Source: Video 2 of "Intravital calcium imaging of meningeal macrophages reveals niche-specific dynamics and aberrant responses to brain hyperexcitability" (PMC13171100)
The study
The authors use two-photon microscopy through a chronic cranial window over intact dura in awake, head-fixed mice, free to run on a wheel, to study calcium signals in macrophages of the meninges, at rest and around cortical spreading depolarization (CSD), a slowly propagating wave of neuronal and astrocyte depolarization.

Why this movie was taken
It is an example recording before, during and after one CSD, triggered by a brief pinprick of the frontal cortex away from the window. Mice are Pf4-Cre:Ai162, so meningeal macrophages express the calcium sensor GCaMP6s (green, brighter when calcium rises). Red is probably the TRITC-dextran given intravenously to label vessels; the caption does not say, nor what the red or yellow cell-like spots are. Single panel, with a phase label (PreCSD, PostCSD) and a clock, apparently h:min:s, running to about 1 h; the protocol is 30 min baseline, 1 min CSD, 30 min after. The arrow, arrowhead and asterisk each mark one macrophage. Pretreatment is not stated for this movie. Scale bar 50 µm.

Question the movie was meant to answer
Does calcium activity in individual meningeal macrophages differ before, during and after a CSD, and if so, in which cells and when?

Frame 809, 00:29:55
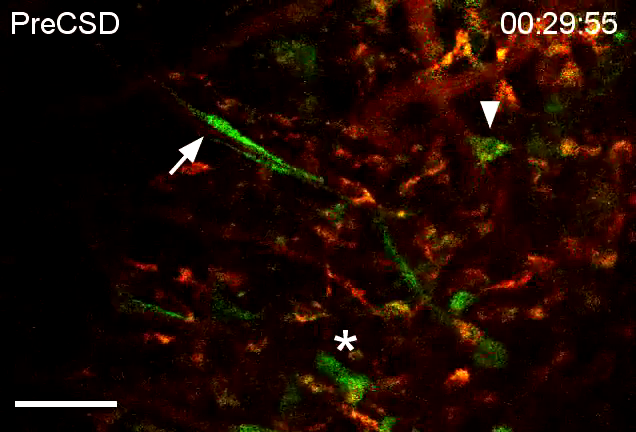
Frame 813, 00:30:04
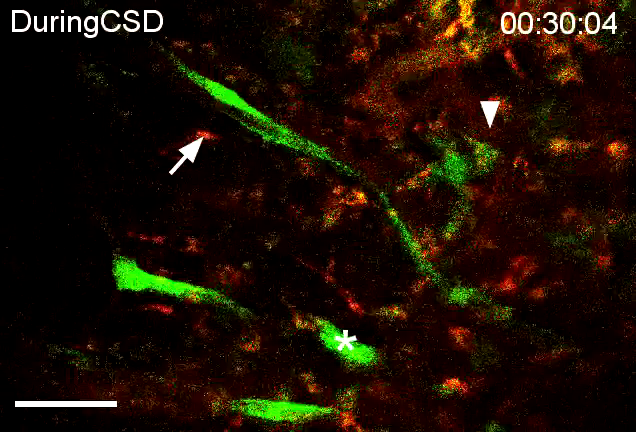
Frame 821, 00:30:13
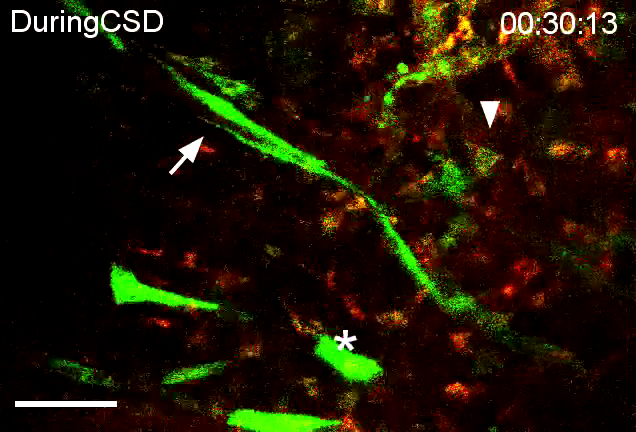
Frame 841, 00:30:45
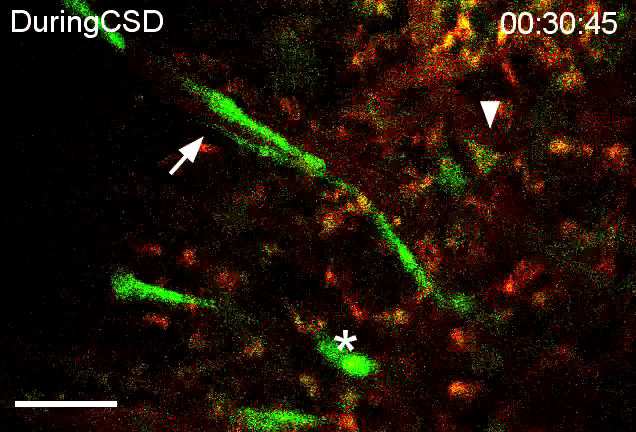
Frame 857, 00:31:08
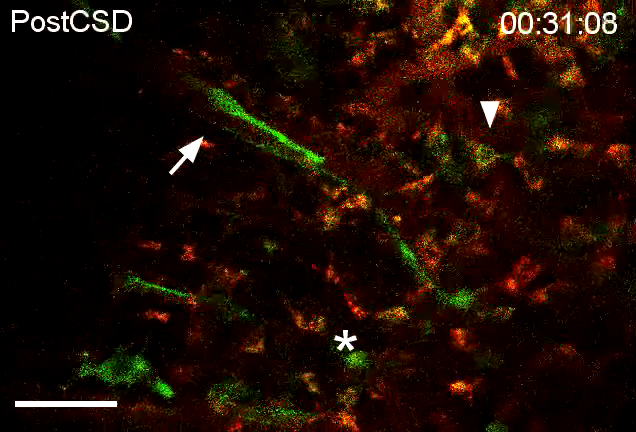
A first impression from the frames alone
Calcium response follows the size of local meningeal displacement. Frames: between 29:59 and 30:04 the lower-left cell moves about 16 µm, the asterisk cell about 11 µm and the arrowhead cell about 5 µm. The first two become intensely lit, while the arrowhead cell does not respond. Shear and calcium rise fall in the same sampling interval. Knowledge: meningeal deformation accompanies CSD, and macrophages can express mechanosensitive channels such as Piezo1. Inference: graded local strain, not only a diffusing mediator, could decide which cells respond. Caveats: only three cells were measured, displacement is not strain, and cells that moved more may also have changed depth more. Signal stays high after partial tissue return, so deformation could at most start the event.

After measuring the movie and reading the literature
Immune cells that slid together lit up together
When the depolarization wave reached this one field, all six trackable immune cells that shifted about 14 µm lit up and none of three that barely shifted did, but the six moved almost equally, so the movie cannot show that more movement gives more response or that movement is the cause.

First, what could not be tested. The movie has no equally fast shear without CSD, no strain or depth measurement and no blocker; it is one CSD in one field, and the other movie has no CSD. Cause is therefore open. A recount also went against my first reading, which I have narrowed.

At the arrival of the depolarization wave the meninges deform abruptly. Nothing moves by more than a pixel or two up to 29:59; one decoded frame later left and top landmarks have jumped about 29 px (14 µm), while centre and right landmarks move -3 to +10 px vertically. The lower-left and asterisk cells shift 16 and 13 µm and brighten; the arrowhead cell shifts 4 µm and does not. The first reader's observation is confirmed.

Does it extend beyond three cells? Of 15 cells or spots examined, six could be tracked with a large shift and all six brighten; three had a small shift and none does; one is ambiguous and five could not be assigned. This favours a link between moving and responding, at least as a yes-or-no split. The cells are not independent, two of the six are compromised by overlap or the frame edge, and cells may change depth.

The claim that response follows the size of movement is not readable here. The six movers shifted 27-30 px, so there is no range to grade. Within that range the four cleanest cells rise about 3.6- to 25-fold, with saturation and different baselines. Red landmarks beside the asterisk and mid perivascular cells barely moved while the cells did, which suggests two sheets slipping past each other (inference). Rigid registration leaves it unknown which sheet moved.

Slip persists at 23-28 px while calcium returns to near baseline within about a minute (r = -0.34). This excludes calcium simply following slip; it does not exclude slip as a trigger.

The source paper reports acute responses, uses deformation in this video as proof of CSD, and says a mechanical cause cannot be excluded. None of its seven figures plots displacement. Blaeser 2024, opened, tested the idea in afferents and favoured diffusible molecules. I favour shared layer or niche (0.5) over a mechanical trigger (0.3).

What is left as new is a small count in one movie: six of six movers against none of three. Volumetric imaging, with layer assigned before CSD and across animals, would settle it.

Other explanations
1. Mechanical trigger, threshold or rate-sensing (e.g. Piezo1): about 0.3, raised after the recount. For: 6/6 movers vs 0/3; half-rise within two sampling intervals of the jump in the 4 cleanest movers. Against: the roughly 15 px recoil at 814-823 starts no clear second burst (but calcium was already high); poor fit in afferents. Untested: strain, and equal shear without CSD.
2. Graded displacement, the original claim: about 0.05. For: the three chosen cells rank that way. Against: only two displacement levels exist, and fold change spans about 3.6-25 within 27-30 px. This makes grading unreadable; it does not refute it. Rigid registration makes zero displacement arbitrary.
3. Focus or depth change as the main cause: about 0.12, and a contributor in any case. For: structures appear and vanish across the jump. Against: lower-left, asterisk, arrow and mid perivascular cells were visible before, brighten, then fade while the shift persists; whole-field red stays 25-27.
4. Display change: about 0.01 (red mean steady).
5. Cut at exactly 30:00, where jump, label and clock boundary coincide: about 0.2 that it affects timing. It would undo the simultaneity, not the mover/non-mover split.

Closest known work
Nearest: PMC10942541 (Blaeser 2024, opened). Same laboratory, window, awake mice and pinprick CSD; it measured scaling, shear and Z-shift (6 CSDs, 6 mice) and concluded that acute afferent activation is mostly non-mechanical. Same question; differs in cell type (sensory afferents) and number of animals.
PMC13171100 (source, opened): raises the mechanical alternative for macrophages without testing it.
Left as new: only the count that large movers respond (6/6) and small movers do not (0/3), in one macrophage movie.
Abstracts or openings only: PMC5242377 (CSD sensitizes afferents mechanically), PMC9604291 and PMC9861983 (Piezo1 agonists in afferents, trigeminal neurons and glia). Seven searches showed no paper relating macrophage calcium to CSD strain; this covers titles and abstracts in open PMC only.

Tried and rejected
Withdrawn from my first report: that equally moving cells respond 'very differently or at different times'. That rested on yellow cells of uncertain identity (4 near the upper vessel, 0.9-1.5-fold) and on signals whose own displacement was never tracked (vessel wall, top-left, bottom-left). The 4 cleanest movers all rise within two intervals.
Failed tests: whole-frame phase correlation (dominated by overlays); first patch search hit its limit; automated layer assignment weak for green cells; green tracking failed for the arrowhead (NCC 0.48, so the centroid is used) and for the spots at (455,199) and (490,345); the spot at (236,310) matched poorly and two others had almost no baseline signal. The spot at (455,199) brightens at the position expected for a mover (0->59) but could not be tracked, so it is not counted. No jump of matching speed before CSD in the best-tracked patches, only slow drift. Image borders gave no registration offset.

